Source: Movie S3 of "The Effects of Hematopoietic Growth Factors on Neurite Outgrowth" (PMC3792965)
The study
The authors culture cortical neurons from embryonic day 18 rats and test whether two blood-cell growth factors, stem cell factor (SCF) and granulocyte colony-stimulating factor (G-CSF), act on neurites, and which signalling pathways are involved.

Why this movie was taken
It is one of three live-imaging conditions (medium alone, SCF+G-CSF, and SCF+G-CSF with an NFκB inhibitor). This is the inhibitor condition: BAY 11-7082 (10 µM) was added before SCF+G-CSF (the caption says 60 min before, the methods say 5 min). Neurons sit on poly-D-lysine-coated glass at low density. Single bright-field view, no fluorescent marker, 40x air objective on a confocal microscope, 37°C and 5% CO2. Recorded from 8 to 26 h after seeding, stated interval 30 min; the file holds more distinct frames than that interval would give, so the time per frame is unsure. No clock is printed. The scale bar appears to read 25 µm.

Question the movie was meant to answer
How do the shape and processes of a cortical neuron change over these hours when the growth factors are given together with the NFκB inhibitor?

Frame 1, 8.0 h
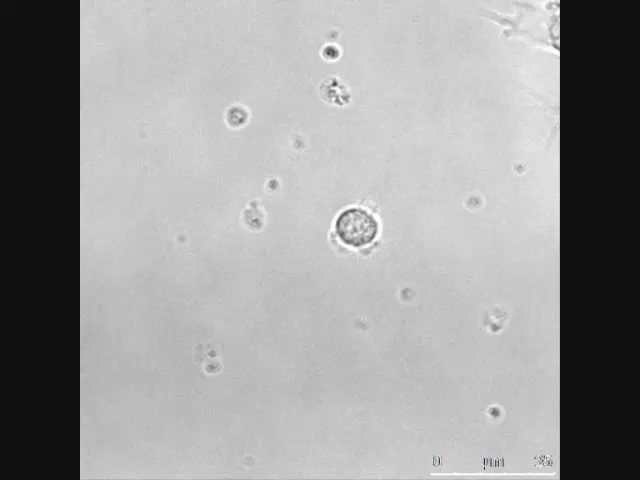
The neuron in mid-field is at the very start of building its processes. Dissociated embryonic cortical neurons lose their neurites and must regrow them: in other cultures the cell sticks to polylysine, spreads an actin-rich skirt of lamellipodia and filopodia (stage 1), then microtubules push into a few points to form minor neurites (stage 2), one of which later becomes the axon.

This cell looks like stage 1. Its soma is round, about 9 µm across by the scale bar, with a granular interior and a sharp edge, and only a low, patchy fringe of short protrusions reaches the glass around it. No neurite has formed. The intact outline suggests a living cell, though one bright-field frame cannot prove it. A second cell at the field's edge already has branching processes, so neighbours under the same treatment are not in step. The smaller bodies scattered around are probably fragments and dead cells from dissociation.

SCF and G-CSF act through the receptors c-Kit and G-CSFR, whose signals can converge on NFκB, a transcription factor. BAY 11-7082 blocks IκBα phosphorylation, keeping NFκB in the cytoplasm, but it also hits other targets. The test is whether this cell can extend and keep neurites despite the block; a single cell without the paired movies cannot settle the cause.

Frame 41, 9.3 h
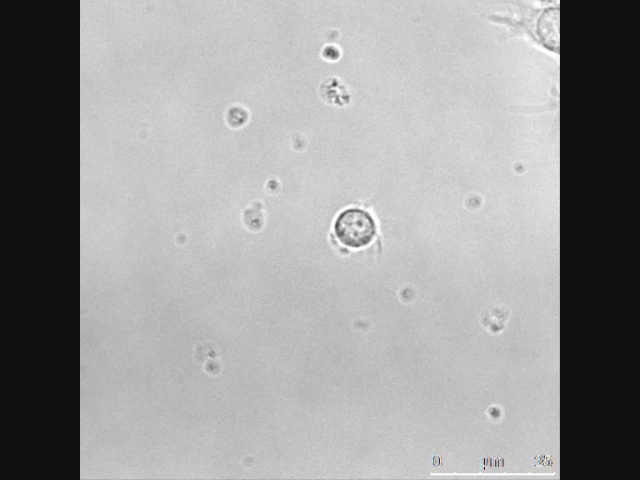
The neuron is still at stage 1, but it is rearranging its actin-rich edge. The patch of fringe beneath one flank has given way to a few fine, straight spikes about 3–4 µm long, with fainter ones alongside, while the opposite flank keeps its ruffled lobes. These are probably filopodia, built from bundled actin and able to probe the polylysine surface. They are too thin and short to call neurites, and nothing yet shows microtubules filling one. The soma stays round; one or two dark spots now stand out inside, perhaps nucleoli, though a slight focus change could reveal them.

The neighbour at the field's edge is more active. Its soma has shifted a few micrometres into view while debris stayed put, and a fan of processes beside it spread and then thinned to slender, straight strands, consistent with protrusion followed by partial withdrawal. Protrusive activity therefore persists with BAY 11-7082 present, but whether it is weakened cannot be judged here.

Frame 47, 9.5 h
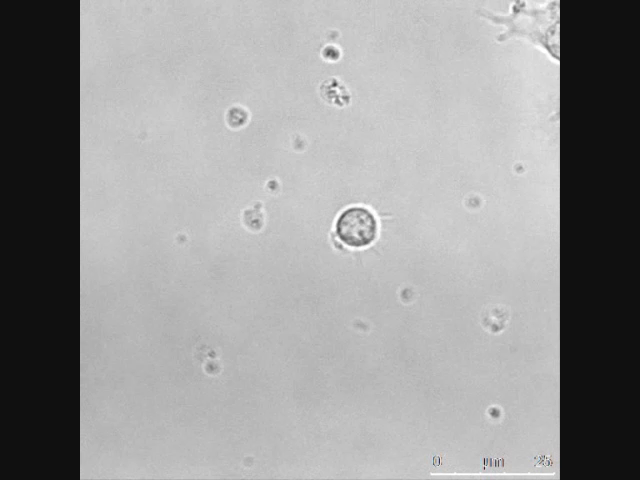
The neuron is still in stage 1, and its edge is turning over without committing to a neurite. The spikes beneath its flank have largely withdrawn, leaving faint traces, while two fine parallel spikes about 3 µm long now project from the side facing the neighbour. The ruffled lobes opposite have shrunk to a compact remnant. Such swapping fits filopodia that grow by actin assembly at their tips and retract when rearward flow wins; in other neurons, lasting neurites need microtubules to invade, and none is evident here. The dark spots inside the soma have changed arrangement, which weakens the nucleolus reading.

The neighbour has spread a broad, forked sheet where only thin processes lay, its longest tip reaching 1–2 µm farther, while its slender strands on the other side are gone apart from a stub at the field's edge. Its soma has moved partly out of view. These changes separate two successive snapshots about half an hour apart, so the order in which they happened cannot be seen. The neighbour can still build protrusions in the presence of the inhibitor.

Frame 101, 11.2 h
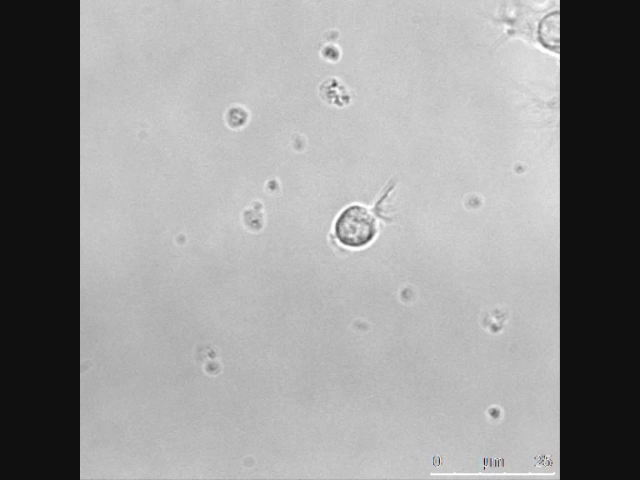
The neuron has broken its symmetry, at least for now: protrusion that was scattered around the soma is concentrated at one site, possibly the first step from stage 1 toward a minor neurite. Its parallel spikes gave way to short ones at other points of the edge by 9.9 h. A tuft stood on the upper flank by 10.4 h, close to where a smaller tuft stood at 8.5 h, and by 10.9 h a fan had replaced it, its longest strand about 7–8 µm, with shorter spikes splaying beside it. Most spikes elsewhere have gone. The soma now tapers toward the fan's base, suggesting cytoplasm or tension directed into it. Microtubules may be entering, but bright field cannot show them. The fan appears in only one half-hourly snapshot so far, so its stability is unknown and it could still collapse.

The neighbour's broad sheet has shrunk to fine spikes and its soma has moved back into view. Below it, the fan of strands that had nearly withdrawn at 9.5 h returned as a branched process by 9.9 h, then became a faint spray of filaments; its parent cell is out of view.

BAY 11-7082 therefore has not prevented this cell from starting a process, though any delay needs the paired movies.

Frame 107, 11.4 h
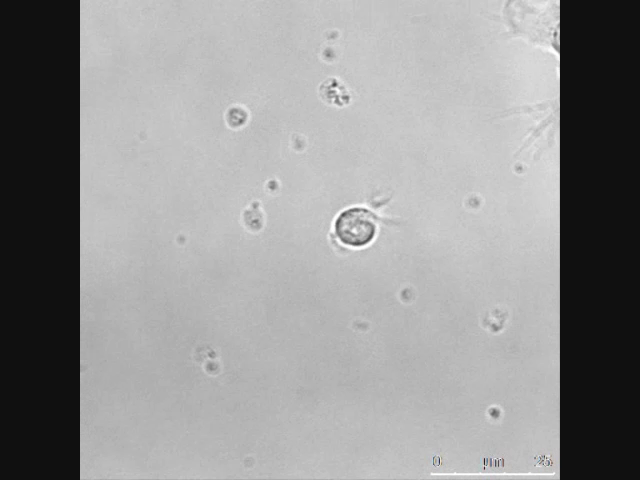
The neuron has partly lost its fan, so the move toward a minor neurite was not yet stabilised. The longest strand is gone; a short, blurred tuft and a separate thin spike, about 4–6 µm long, now splay from the same shoulder. The soma has not rounded up: it still bulges toward that shoulder, and its dark rim opens there, so cytoplasm or tension is probably still drawn to the site. The loss of the strand within half an hour weakens my suggestion that microtubules were entering: an actin-based fan, pulled back by rearward flow and myosin contraction, fits better. Yet protrusion and soma shape both keep to the same side, so some local polarity, perhaps adhesion or actin-regulating signals, may persist.

The neighbour's soma has slid mostly out of view, leaving a broad, thin veil of lamella on the glass. Below it, the faint spray has regrown into two diverging bundles reaching about 13 µm into the field, resembling a growth cone's filopodia. Since that growth occurs in the same medium, BAY 11-7082 is not blocking protrusion outright, and the main neuron's retraction cannot be pinned on the drug.

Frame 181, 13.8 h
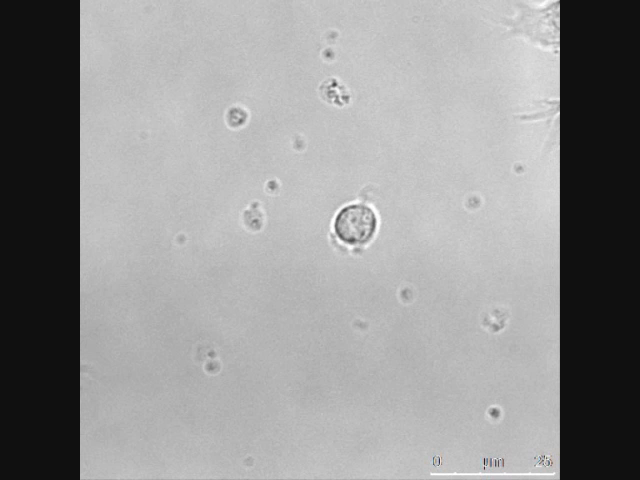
The neuron has lost its fan and returned to stage 1, trying protrusions at one site after another without stabilising any. By 11.9 h the fan was gone, the soma had rounded, and fine spikes radiated from several parts of the edge. At 12.3 h the longest, a thin strand of about 6 µm, stood at the base of the soma. It was gone by 12.8 h, when a V-shaped pair rose from the upper pole; this has since dwindled to a curled tuft about 4–5 µm long, with small ruffles at the base. This roaming weakens my idea of a persisting local polarity, though the upper side is still revisited. Actin is probably assembling and being pulled back faster than adhesion or microtubules can secure a process.

The neighbour's soma moved into view, bristling with spikes, then slid out again, leaving a fringed lamella. A rounded, granular body about 3 µm across sat against its lower edge at 12.3 h and was gone from view by 12.8 h; it may be a large bleb or an attached cell fragment, and a single snapshot cannot tell. Farther below, the two bundles dissolved into a faint spray, then regrouped into shorter, denser strands about 9 µm long. Both cells remain motile under BAY 11-7082; the main neuron's shortfall is in keeping protrusions, but this movie alone cannot attribute that to NFκB.

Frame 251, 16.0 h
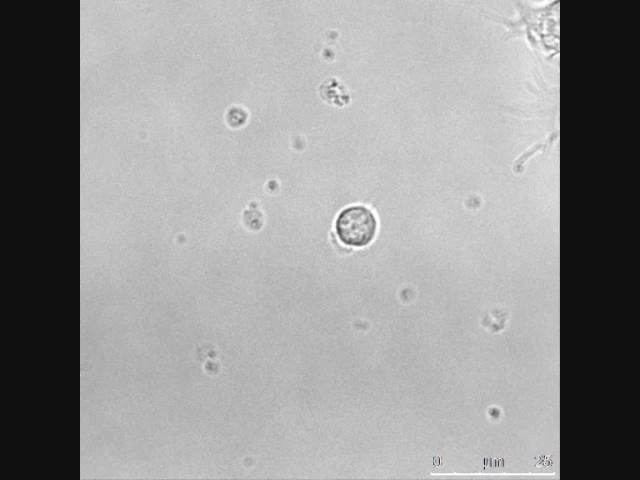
The neuron has retracted almost all its protrusions and is still in stage 1. Its curled tuft became a splayed pair of spikes by 14.5 h, then a thin strand at the same upper pole by 14.9 h. That strand shrank to a stub, and only a tiny spike and the low lobe on the opposite flank remain. Actin-driven probing therefore continued but waned, probably because too few adhesions or microtubules secure each attempt. The soma keeps a sharp outline and its granules rearrange, so quiescence seems likelier than death.

The process below the neighbour has advanced further. Its strands fanned out, and a thicker fork stood among them by 15.3 h. By 16.0 h a stout, rod-like branch about 11 µm long reached a debris particle, with fine filaments fanning beside it. This resembles a growth cone consolidating a branch, perhaps with microtubules entering; contact with the particle may be chance, since the particle has not moved. The neighbour's soma edge has become more lobed and spiky. Under BAY 11-7082, then, one cell can thicken a process while another stalls, so the stall cannot be assigned to NFκB from this movie.

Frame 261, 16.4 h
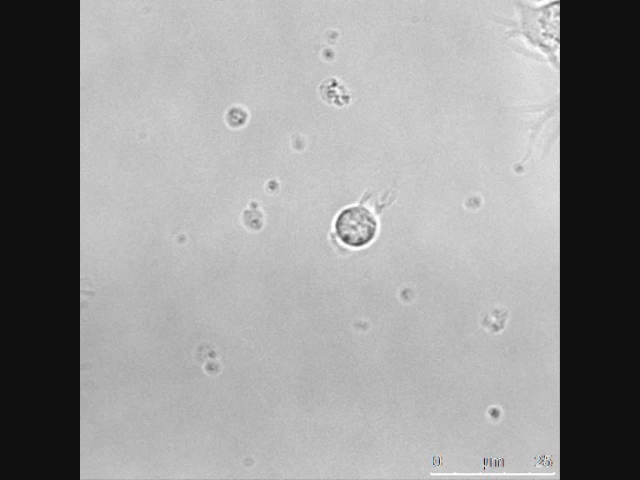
The neuron has resumed protruding, so its near-bare state at 16.0 h was a pause rather than lasting quiescence, and this new growth supports the view that it is alive. By 16.2 h two processes had risen from the upper shoulder, where only a tiny spike remained: a short spike of about 3–4 µm and a broader-based, forked or looped one of about 5–6 µm. Both are caught in a single snapshot, and the previous one lies half an hour earlier, so how long they last is not yet known. This is probably renewed actin assembly, with the loop perhaps a small lamella edged by filopodia. The return to this shoulder partly revives the local-polarity idea, but earlier fans here collapsed, so a neurite is not yet established.

The process below the neighbour has lost its stout branch; a thin, wavy strand still leads to the unmoved particle, beside splayed filaments. This weakens my consolidation reading and suggests retraction or thinning, perhaps with the tip still attached. BAY 11-7082 has not abolished protrusion.

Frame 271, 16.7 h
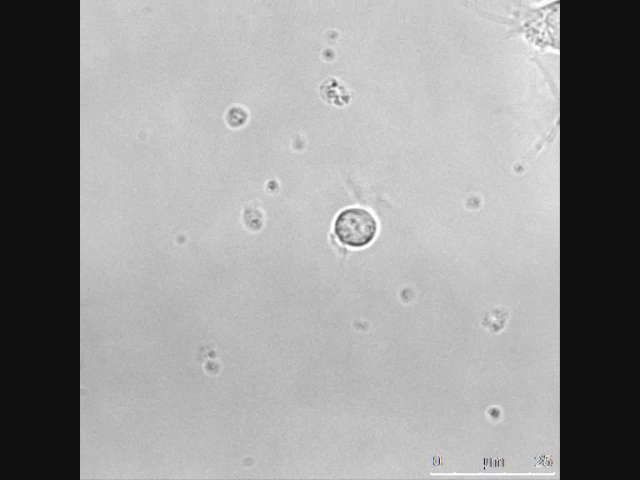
The neuron is still in stage 1: the two processes that had just risen from its upper shoulder were not kept. The forked or looped one has flattened to a faint trace, and a thin, blurred strand of about 6 µm now leans from the upper pole, while short spikes have sprouted from the low lobe on the opposite flank. Actin is probably still being assembled and pulled back in cycles. The strand's faintness may mean it is thin or slightly out of focus, and nothing suggests a microtubule-filled shaft.

The neighbour's soma has drawn back from its lower corner, where a curved strand now lies, and fine spikes reach farther from its side. In the process below, the sideways filaments are gone. A straighter, thicker, uneven strand points at the unmoved particle, with only a faint link across the last few micrometres. This could be filaments bundling under tension or partial retraction, so my earlier thinning reading is not settled. Remodelling continues in both cells under BAY 11-7082.

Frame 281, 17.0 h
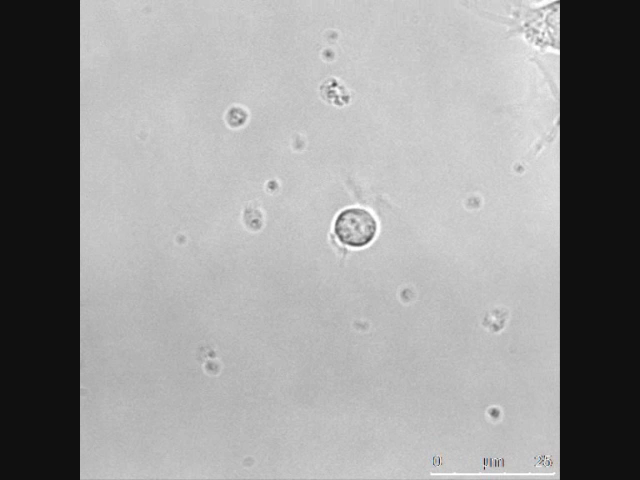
The neuron's behaviour over this interval was not recorded: both ends of it show one and the same snapshot, so the neuron appears still in stage 1 with its faint strand, its trace beside it and its short spikes unmoved. The granules inside the soma, the neighbour's spikes and curved strand, and the process pointing at the particle match exactly as well.

This is not a biological pause. The cells were imaged about every half hour and each image was repeated many times in the movie, and living cytoplasm does not hold every granule still. Filopodia can extend and withdraw well within half an hour, so the movie samples the neuron's protrusions sparsely and cannot time their growth or collapse. The interval therefore says nothing about stabilisation, or about whether BAY 11-7082 affects process growth.

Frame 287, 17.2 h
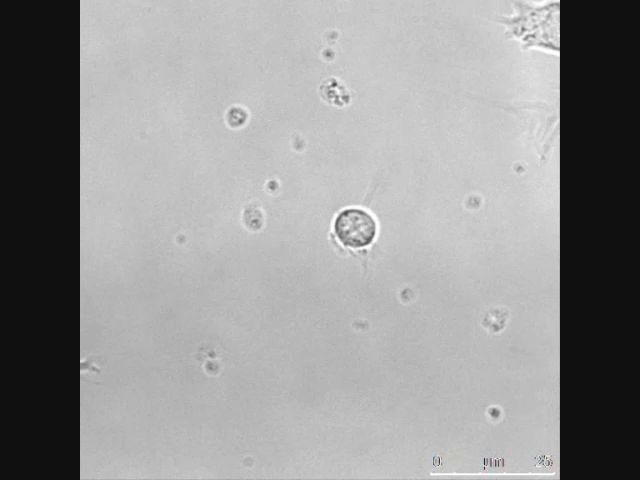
The neuron is still in stage 1, swapping protrusions rather than building on them. The faint strand at its upper pole and the trace beside it are gone. A straighter strand of about 6 µm rises from nearly the same site, while the low lobe has spread along the base and sends a fine spike outward. The soma's granules have rearranged, so the cell looks alive. Actin probably still assembles at favoured sites without microtubules securing a shaft.

The process below the neighbour has let go of the unmoved particle: its strand now ends about 5 µm short, so retraction or detachment fits better than consolidation. It has meanwhile thrown out fine sideways filaments, the faintest reaching about 18 µm from the field's edge, as a reorienting growth cone might. The neighbour's curved strand is gone, and its visible cytoplasm is now crowded with dark granules. At the opposite edge of the field, where only faint tips had shown, a dark forked tip has entered from an unseen cell.

All of this separates two snapshots half an hour apart, long enough for whole protrusions to be replaced. Protrusion continues under BAY 11-7082.

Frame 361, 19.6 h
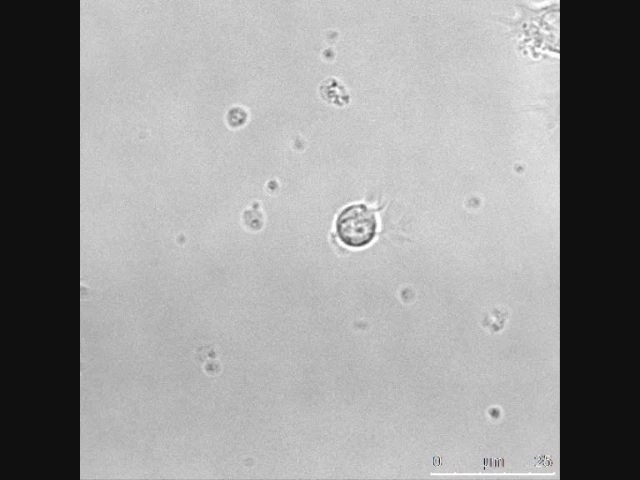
The neuron has made its strongest attempt at a process so far, then lost it, so it remains in stage 1. By 17.6 h its thin strand had given way to a dense, paired process about 7 µm long on the upper shoulder. By 18.1 h this was a short stalk splitting into a splayed, growth-cone-like tip reaching about 9 µm. It narrowed to a single spike by 18.6 h and was gone by 19.1 h, leaving small ruffles and a flattened soma flank. Short spikes and a faint fan now spread from that side. Microtubules may have entered the stalk briefly, but its loss within about an hour suggests that adhesion or microtubule support failed against contraction. The repeated return to this shoulder strengthens the local-polarity idea.

The process below the neighbour regained the unmoved particle at 17.6 h with a thick branched arbor, then withdrew to faint filaments, so its earlier detachment was not a final retraction. The neighbour's granules, already crowded at 17.2 h, now form a beaded fringe along its edge, perhaps vesicles or blebs. BAY 11-7082 still permits initiation here; whether it impairs stabilisation needs the paired movies.

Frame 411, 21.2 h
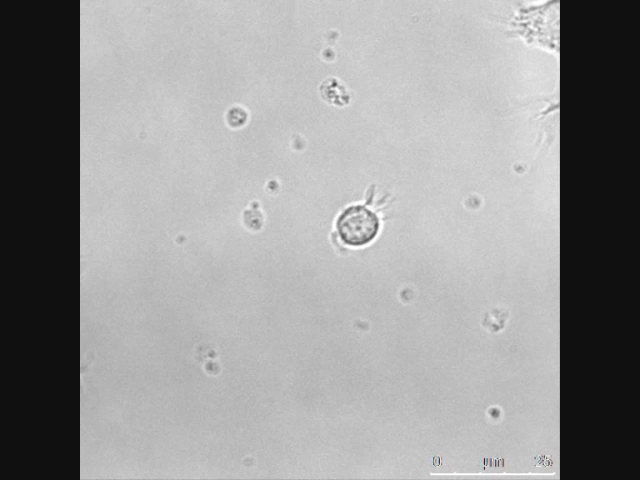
The neuron has made its longest reach so far, again without keeping it, so no lasting neurite is established. By 20.1 h the short spikes had been replaced by a splayed fan at the upper shoulder, its main strand reaching about 10 µm. By 20.6 h this gave way to one thicker, slightly curved process of about 6 µm, and now a slim process of about 5 µm stands beside several shorter spikes. The fan's faint base and dark outer strand suggest a thin lamella carrying bundled actin, which probably collapsed or swung into the curved process. Successive attempts at one shoulder favour lasting local polarity with failing stabilisation.

The neighbour's soma slid back into view with a smooth contour by 20.1 h, placing the beads in its peripheral fringe rather than on the soma surface, which makes blebbing less likely; by now that contour has moved mostly out of view again behind the beaded fringe. Below it, straight strands withdrew and a short, forked tip replaced them. Initiation under BAY 11-7082 is thus vigorous; the drug's role in the failed retention remains untested here.

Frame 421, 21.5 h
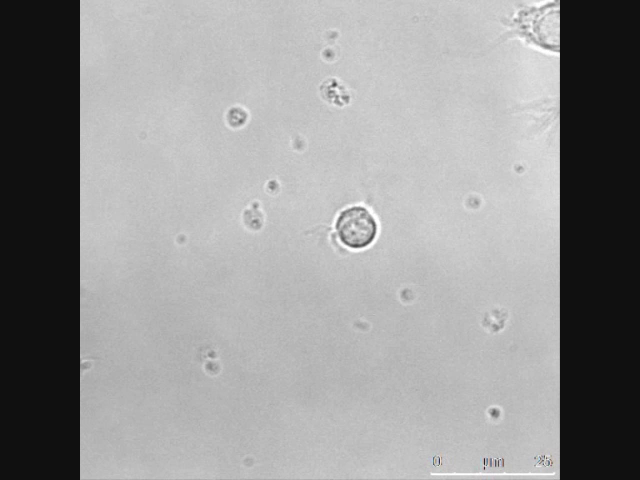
The neuron has pulled back its whole cluster at the upper shoulder and is now probing from the opposite side, so it remains in stage 1. The slim process of about 5 µm and the spikes beside it are gone apart from a faint nub, while a thin, slightly bent strand of about 5 µm has emerged beside the low lobe. It looks like a filopodium, probably drawing on actin and membrane freed by the retraction, though the two events may be independent. This switch weakens the lasting-polarity idea: the shoulder is favoured, not fixed. The sharp soma edge and rearranged granules still suggest a living cell.

The neighbour's smooth, rounded contour has come back into view inside its beaded fringe, as at 20.1 h, so its soma is shifting to and fro. Below it, the dark forked tip has dissolved into faint, splayed filaments about 9 µm long. Protrusion under BAY 11-7082 continues, but retention still fails in the main neuron.

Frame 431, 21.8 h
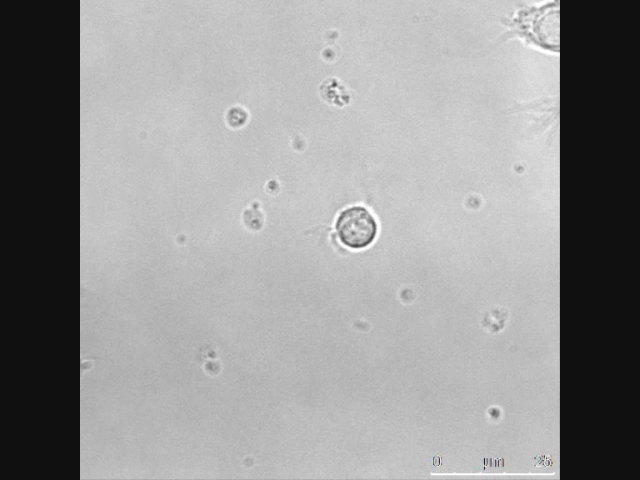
The neuron's behaviour over this interval was not recorded, because both ends of it show the same snapshot, with the neuron in stage 1. The bent strand of about 5 µm beside the low lobe, the lobe itself and the faint nub at the upper shoulder, along with every granule in the soma, are identical, as are the neighbour's beaded fringe and the splayed filaments below it.

As at 17.0 h, this reflects half-hourly imaging with repeated frames, so it cannot count as the new strand being stabilised. Whether microtubules or adhesions secure that strand, or it is pulled back like the earlier ones, is still open, and the interval adds nothing about the effect of BAY 11-7082.

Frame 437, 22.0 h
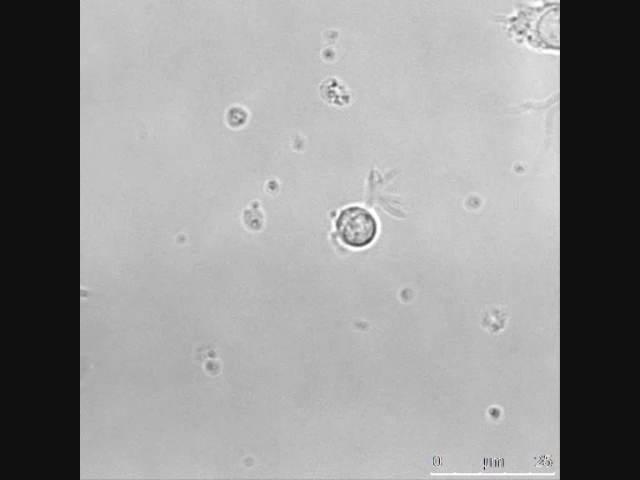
The neuron has withdrawn its bent strand beside the low lobe and rebuilt a large protrusion at the upper shoulder, its broadest so far. Two splayed arms rise from a shared base: a stalk about 8 µm long that divides at its tip, and a frond of fine, parallel filaments about 7 µm long beside it. This resembles a small growth cone, probably actin bundles fanning through thin lamella, with no thick shaft to suggest microtubule support. The bent strand was therefore gone within half an hour of being seen, and the return to this shoulder strengthens the case for a favoured but not fixed site. A small bead now sits on the opposite flank, perhaps a retraction remnant.

Below the neighbour, the splayed filaments have given way to one thicker, curved strand about 10 µm long and a faint side strand, suggesting bundling. Protrusion stays vigorous under BAY 11-7082; whether the fan lasts is the open question.

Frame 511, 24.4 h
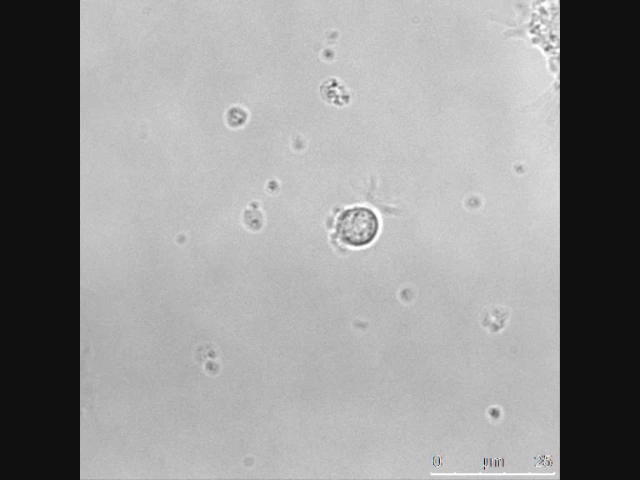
The neuron has lost its broad fan and rebuilt only a weaker version at the same shoulder, so it is still in stage 1 more than a day after seeding. By 22.8 h the fan was down to one short, dark spike of about 5 µm with faint filaments beside it. Protrusion then spread around the soma and nearly vanished by 23.6 h, before two thin arms regrew by 24.0 h; they are now fainter, reaching about 5–6 µm. Actin probably reassembles at this favoured site, but nothing suggests microtubules securing a shaft. Rounded lobes have gathered along the opposite flank, where I saw one bead; they may be collapsed ruffles or small blebs, and blebs could signal stress.

The process below the neighbour branched and reached about 17 µm into view at 22.8 h, then withdrew. The neighbour's soma contour has slid out of view, leaving its beaded periphery with spikes and a thin trailing strand. Initiation thus outlasts BAY 11-7082 treatment, while retention fails in the main neuron for reasons this movie cannot assign.

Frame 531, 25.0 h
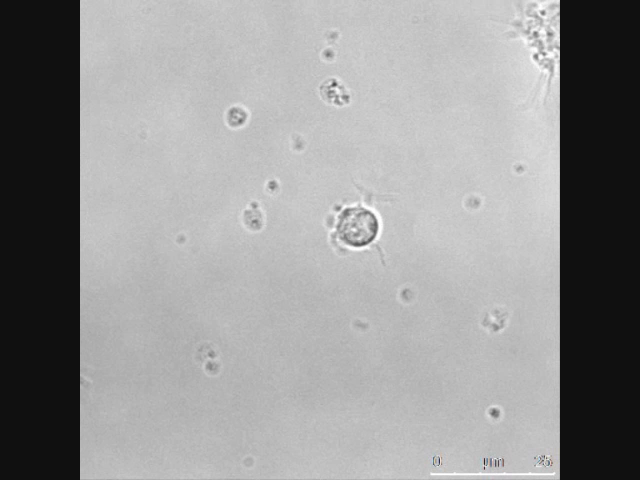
The neuron has reorganised its upper protrusion and opened a second site, yet it still has no lasting neurite and remains in stage 1. The two faint arms have given way to a short stalk at the upper pole, which splits into a curved strand and a pair of fine, straight filaments, each reaching about 5–6 µm. A slightly bent strand of about 4–5 µm has also emerged from the base of the soma, away from the lobes. These are probably actin bundles, with the stalk perhaps a narrow lamella; microtubule entry cannot be seen. The soma's granules have rearranged within a sharp outline, and the rounded lobes barely changed, so retained ruffles or remnants now seem likelier than active blebs.

The neighbour's granular periphery has moved farther into view, with a tapered corner trailing several strands of about 8 µm, suggesting forward movement or local protrusion. The new shapes are known from one snapshot only, half an hour after the last, so nothing yet shows whether they are stable. Both cells still probe under BAY 11-7082.

